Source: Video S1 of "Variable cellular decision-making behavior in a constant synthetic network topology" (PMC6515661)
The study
The authors build a gene circuit in budding yeast (Saccharomyces cerevisiae) in which two transcription factors each activate their own synthesis and repress the other's. All parts derive from the TetR protein. They vary repressor strength, operator number and gene dosage without changing the wiring, and test what this does to expression.

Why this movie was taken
It follows live cells of one clone with strong repressors (TetR fused to SSN6) and two operator repeats per promoter (tetO-2x); a companion movie shows a weak-repression clone. One activator is fused to GFP (green), the other to mCherry (red); overlap of the two would look yellow. Cells were grown in doxycycline, which keeps the circuit off, then washed and placed on an agar pad without it. Single panel, wide-field deconvolution microscope, images every 15 min. The printed clock runs from 7.0 to 16.5 hrs; its zero is not stated, but is probably doxycycline removal. No scale is given.

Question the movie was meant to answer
With strong mutual repression, how do GFP and mCherry levels in individual cells and their neighbours behave over time once the circuit is allowed to run?

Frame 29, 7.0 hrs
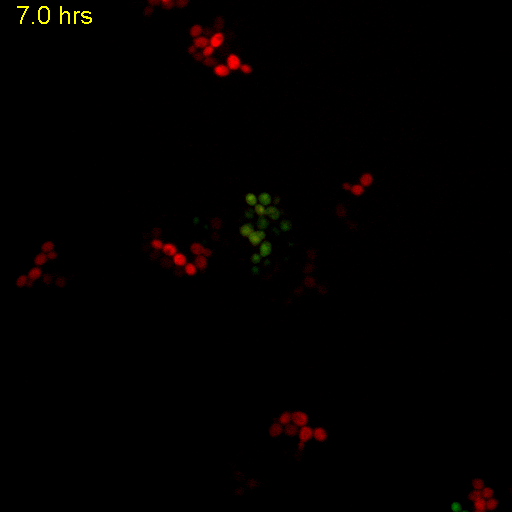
Each yeast cell carries two self-activating transcription factors, one fused to GFP and the other to mCherry, and each side also represses the other. The TetR-derived parts bind tet operators only without doxycycline, so removing the drug lets both loops start. Ssn6 represses by recruiting the Tup1 corepressor (PMC5650148), which makes TetR-SSN6 a strong repressor. A small early lead by one activator should therefore be amplified while its rival is shut down, and daughters should inherit the winner through the cytoplasm and nucleus they receive. The movie tests whether cells commit to one state and hold it.

Both loops stay silent for almost five hours of the clock, then ignite in one or two cells per microcolony at about 5 hrs. Most leaders light up with mCherry alone. The leaders of the central cluster make both proteins in the same cells, with similar signals near 5.8 hrs; by 7.0 hrs GFP has moved ahead to about 1.5–2 times the mCherry signal. These cells passed through a mixed state and are tipping toward GFP. A GFP cell also sits beside an mCherry group at the lower edge, so neighbours need not match, though they may not be kin. Levels vary widely within clusters, as expected if loops ignite at different times, with focus contributing.

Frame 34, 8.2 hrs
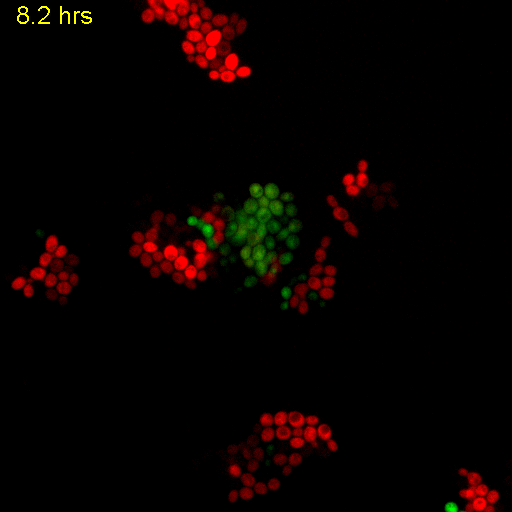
Both loops are producing activator faster than growth dilutes it, and the mCherry-dominated cells keep brightening without visibly gaining GFP. Visible cells more than double in several microcolonies in about 75 min, probably too fast for division alone, so many previously dim cells must be switching on late.

Those late cells do not all copy their neighbours. Beside the left-central mCherry group, a short file of barely detectable cells becomes strongly GFP-positive, and new GFP cells appear from about 7.8 hrs next to the mCherry group below and to the right of the centre. They seem to emerge from dark cells rather than convert from bright mCherry ones, which fits independent, cell-autonomous commitment.

The central cluster tips further toward GFP because GFP climbs while mCherry stalls. In the mixed cells that can be followed, mCherry stays within about a third of its 7.0 hrs level, with no common trend, as GFP rises by up to about twofold; mCherry colonies nearby keep gaining mCherry. Several newly lit cluster cells make GFP with almost no mCherry. Repression of the mCherry loop explains both, although the mCherry already made has not yet clearly fallen, and stacked cells blur some signals.

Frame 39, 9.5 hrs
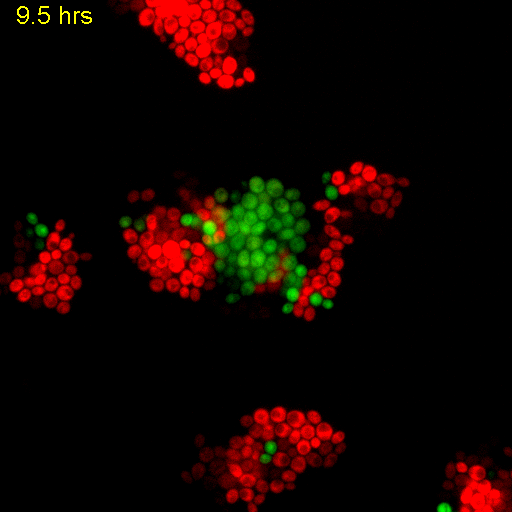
Both winning states are reinforcing themselves: committed cells gain more of the activator they already carry, and no clearly mCherry-dominated cell can be followed turning into a GFP cell. The dim cells in the right-hand group become solidly mCherry-positive. GFP cells meanwhile emerge from nearly dark positions beside that group from about 8.5 hrs, and the faint pair inside the lower mCherry colony becomes bright. Commitment is thus still staggered, probably because each cell's positive loop crosses its threshold at a different time.

In the central cluster GFP rises while mCherry itself begins to fall, by about a third in some mixed cells and hardly at all in others. The mCherry colonies brighten under the same illumination, so bleaching cannot explain the loss; repressed synthesis with dilution and turnover can. Both cells of a new pair left of the neighbouring mCherry colony carry weak mCherry beneath rising GFP, so they are genuinely mixed and may be undecided.

Budding pushes microcolonies together. A mixed-looking spot where GFP and mCherry colonies meet is better explained by stacked cells and out-of-focus light than by co-expression, because its two signals do not share a cell outline.

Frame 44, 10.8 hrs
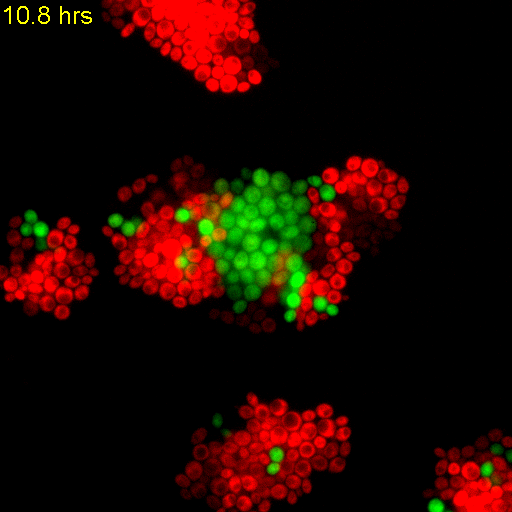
Both states deepen further, and the circuit is still recruiting cells that were silent. GFP cells embedded among mCherry cells grow much brighter, most clearly where the central cluster meets the right-hand group. New GFP cells emerge beside the lower colony from about 10.2 hrs and inside the lower-right one. Very dim mCherry cells also become visible below the central cluster and along colony margins, so late starters can take either state.

The mixed pair left of the neighbouring mCherry colony tips to GFP. In its outer, best isolated cell GFP rises by about three quarters while mCherry stays flat at a low level, although the mCherry colonies keep brightening. That is what a repressed mCherry loop should look like before old protein is lost. No bright mCherry cell visibly converts.

The isolated GFP pairs remain pairs, and the central cluster expands only slightly, yet mCherry declines by roughly a fifth in its followable mixed cells. Protein turnover and swelling of cells probably contribute where division is slow. Mixed-looking spots at the colony boundary are overlap rather than co-expression where they can be resolved: an mCherry cell there has no matching GFP outline and sits against bright GFP neighbours.

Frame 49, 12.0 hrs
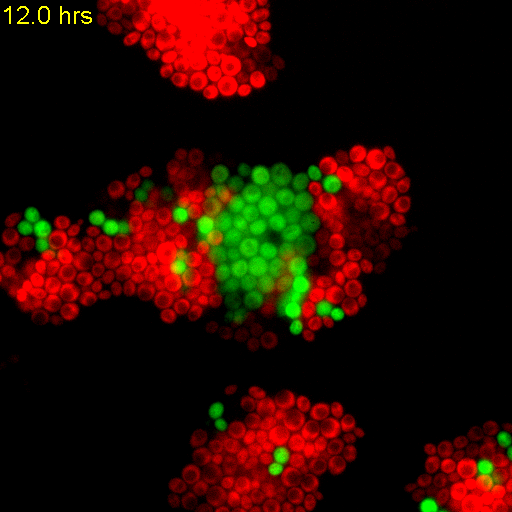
Both states hold, but growth now differs between them. mCherry cells keep budding: small, mCherry-positive cells fill the gap between the two left-hand colonies until they join at about 11.5–11.8 hrs, so daughters carry their mothers' state from birth. GFP cells barely multiply. The four in the far-left colony remain four, and the file beside its neighbour is mostly pushed outward, while the central cluster gains few cells. GFP-state activity may slow division, or slow-growing cells may more readily reach that state by diluting activator less; the movie cannot say which.

Activator levels in many committed cells are levelling off, as expected when synthesis balances dilution and turnover; mCherry stops rising in most colonies by about 11.2 hrs. Late starters still rise: the GFP pair outside the lower colony brightens, and faint GFP cells emerge at the left-central colony's upper edge from about 11.2 hrs. Dim mCherry cells below the central cluster stay dim, so not every cell is climbing to a common high level.

One of the apparent mixtures is clearly overlap. The lower cell of the GFP pair outside the lower colony loses all its mCherry signal within 15 min, far too fast for turnover, as the mCherry cell beside it shifts. At the central cluster's boundary, a discrete mCherry cell still has no matching GFP outline.

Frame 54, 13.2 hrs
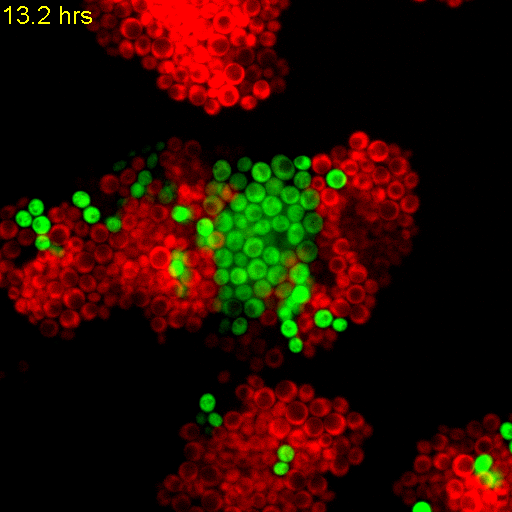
The two states hold through this interval: no bright mCherry cell can be followed turning into a GFP cell, nor the reverse. Late starters still enter the GFP state, as faint GFP cells appear along the upper edge of the left-central colony from about 12.5 hrs and the dim GFP cells already there brighten. By 13.2 hrs very faint GFP cells also sit beside the pair outside the lower colony. They are far dimmer than that pair, so they are more likely slow activators than its daughters, which should inherit a similar concentration, though defocus could dim them.

The once-mixed pair left of the left-central colony is now GFP-positive, its weak mCherry no longer distinguishable from surrounding haze, so mixed cells can resolve to one state. mCherry colonies keep spreading while their mCherry slips by about 5–20%, and the established GFP groups scarcely gain cells.

Cells now show dark interiors, probably vacuoles excluding the activators; these sharpened abruptly by 12.2 hrs through refocusing. In the sharper view the mixed-looking cells at the central cluster's left edge separate into two kinds: one has an mCherry rim without a matching GFP rim, the other a GFP rim around a vacuole with only diffuse mCherry behind it. They are therefore neighbours overlapping in depth, not stable co-expressers.

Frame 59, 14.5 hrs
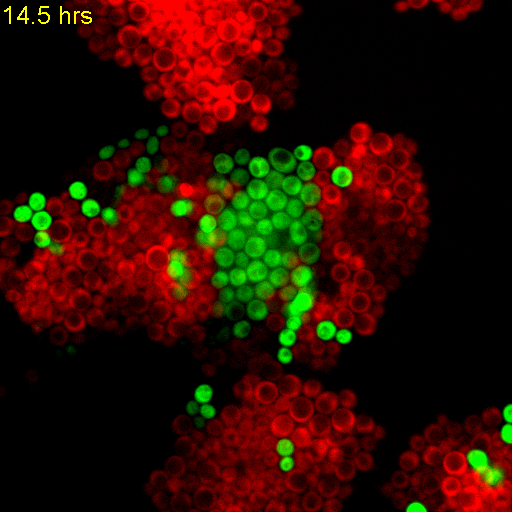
The GFP loop is still igniting in late starters, now slowly enough to follow. The file of small cells along the upper edge of the left-central colony climbs steadily from barely detectable to clearly GFP-positive, with little change in number, so activator is accumulating in existing cells rather than being spread by division. Their similar timing may reflect shared ancestry and a similar starting activator level. The followable late cells show almost no mCherry as they rise, so they start from a silent state, not from the mCherry one. The faint cells beside the pair outside the lower colony brighten too, supporting slow activation. Another very faint GFP cell appears below the left-central colony from about 13.8–14.0 hrs.

Committed cells still hold their state. The mixed-looking boundary cells remain unmatched in outline between mCherry and GFP, so they show persistent stacking rather than long-lived co-expression.

mCherry colonies keep expanding, and the upper one has nearly reached the central group, while the far-left GFP cells remain four. mCherry dims by roughly 10–15% in all the main colonies. Growth dilution could contribute, as could bleaching or focus; it is not a switch, since GFP does not replace it.

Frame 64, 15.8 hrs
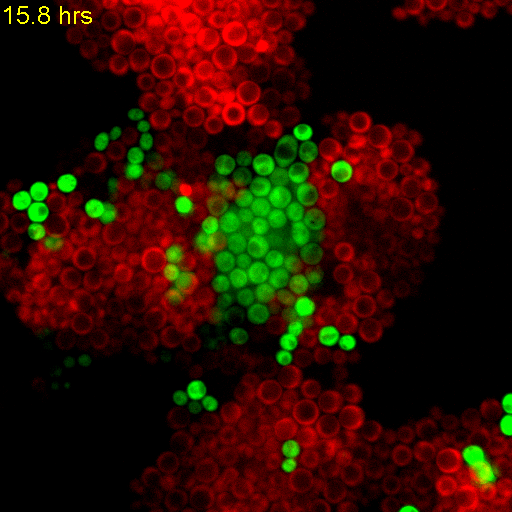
Both states persist for another 75 min, and late activation now involves more than one lineage or site. Below the left-central colony, the faint GFP cells are joined by several others, spread apart and mostly appearing by about 15.2 hrs. They are probably previously silent cells crossing the threshold, though division or cells entering focus could add to the count. The faint cells outside the lower colony keep brightening without multiplying. The file at the left-central colony's upper edge also keeps climbing, by roughly a quarter to a half, but no longer doubles as it did in the previous interval, as expected when a self-activating loop nears its balance with loss.

mCherry cells continue to bud: the lower and lower-right colonies now meet, and the upper one closes on the central cluster. The cluster gains almost no cells, and its GFP level is steady, consistent with slow synthesis balancing slow loss.

Apparent mixing at the borders is overlap. Around 15.2 hrs, bright GFP stacks on both sides of the cluster abruptly separate into individual cells over an mCherry background, probably through shifting layers or focus. At the cluster's left edge the mCherry and GFP outlines still belong to different cells.

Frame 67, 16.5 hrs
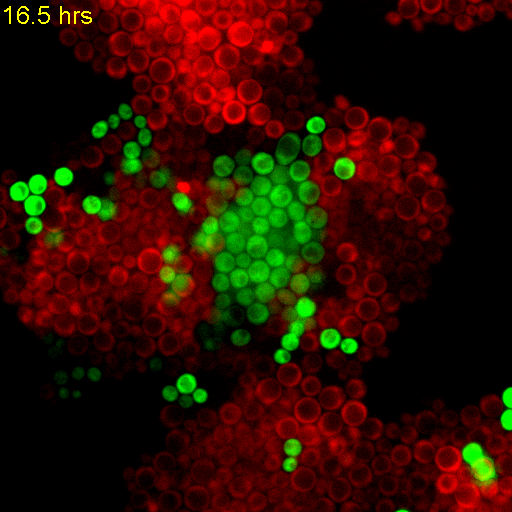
Both states hold to the end of the movie: no clearly mCherry-dominated cell can be followed turning into a GFP cell, or the reverse. Mutual repression with self-activation would explain this persistence over hours, though the movie does not perturb cells to test how stable each state is.

Late starters are still climbing. The scattered faint cells below the left-central colony and those beside the pair outside the lower colony brighten without clear division, so activator is accumulating in existing cells, and a few more faint GFP cells become visible at that colony's lower margin. mCherry colonies continue to spread, carrying GFP cells at their margins outward, while the central cluster keeps its size and GFP level.

The remaining apparent co-expression looks like stacking. In the lower-right colony, the mixed patch resolves into an mCherry rim over GFP signal. The lowest of the far-left four loses more than half its mCherry tint within 45 min, too fast for growth dilution and more like a shifting neighbour. At the central cluster's left edge, an mCherry rim still lies against GFP light that does not share its outline. No cell at these sites can be shown to hold both activators.

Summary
Two TetR-derived activators, tagged with GFP and mCherry, each drive their own synthesis while strong repressors silence the rival, so an early lead should grow into a heritable state once doxycycline is gone. Cells stay silent for almost five hours of the clock, then ignite in one or two cells per microcolony. Most leaders make mCherry alone; the central cluster's leaders make both. By 7.0 hrs GFP is ahead there, while most other microcolonies are mCherry-dominated.

By 9.5 hrs both states are much brighter, and mCherry is beginning to fall in mixed cluster cells while mCherry colonies gain it. New GFP cells emerge from dark positions beside mCherry cells, suggesting cell-autonomous commitment. By 12.0 hrs many committed cells level off, and mCherry colonies pass their state to new buds while GFP groups scarcely multiply.

From 12.5 to 16.5 hrs, silent or very dim cells still enter the GFP state and brighten slowly. mCherry colonies spread and merge but dim, perhaps through dilution, bleaching or focus. No clearly committed cell can be followed switching, though crowding limits tracking.

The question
Largely answered for this clone. Most cells settle into a GFP-high or mCherry-high state and hold it for hours (9.5–16.5 hrs). Neighbours need not match: the GFP pair inside the lower mCherry colony keeps its state to the end. Related-looking groups are mostly uniform, which fits inheritance.

Exclusivity is reached by two routes. Most late starters make one protein from the start. Some cells first make both and then resolve: in the central cluster, and in the pair left of its neighbouring mCherry colony, mCherry stalls and fades by about 13 hrs as GFP rises. The apparent long-lived mixed cells at the cluster's left edge are overlapping neighbours, because their mCherry and GFP outlines do not match. In the companion weak-repression clone, the two signals share outlines in most cells to at least 14.5 hrs. The contrast supports repressor strength as the cause, with one clone of each; stability was not tested by perturbation.

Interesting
1. GFP cells barely divide after 9.5 hrs while mCherry colonies expand. High activator load may slow growth: in the weak-repression clone, a very bright group holding both proteins grows only from about seven to ten cells while a dimmer neighbour at least triples. Toxicity of tet transactivators is reported in other cells (PMC3158098). Slow growers may instead accumulate more activator. I am fairly sure of the difference, not its cause. Track lineages, swap the fluorophores, and compare growth with the circuit held off.

2. After about 12.5 hrs, the clear late starters are GFP-positive, often in files or groups, and those that could be followed show almost no mCherry beforehand. They may share a nearly silent, inherited state that escapes toward GFP. I am moderately sure of the pattern, but dim mCherry starters could be hidden. Follow lineages from doxycycline removal, with a constitutive marker to reveal silent cells.

3. By 14.5–16.5 hrs many mCherry cells are thin rings around large dark interiors, while most GFP cells look fuller. mCherry cells may have larger vacuoles, perhaps from ageing or nutrient limitation. I am unsure, because focus and brightness affect this, and ring-like cells holding both proteins also appear in the weak-repression clone. Stain vacuoles, take z-stacks and supply fresh medium.

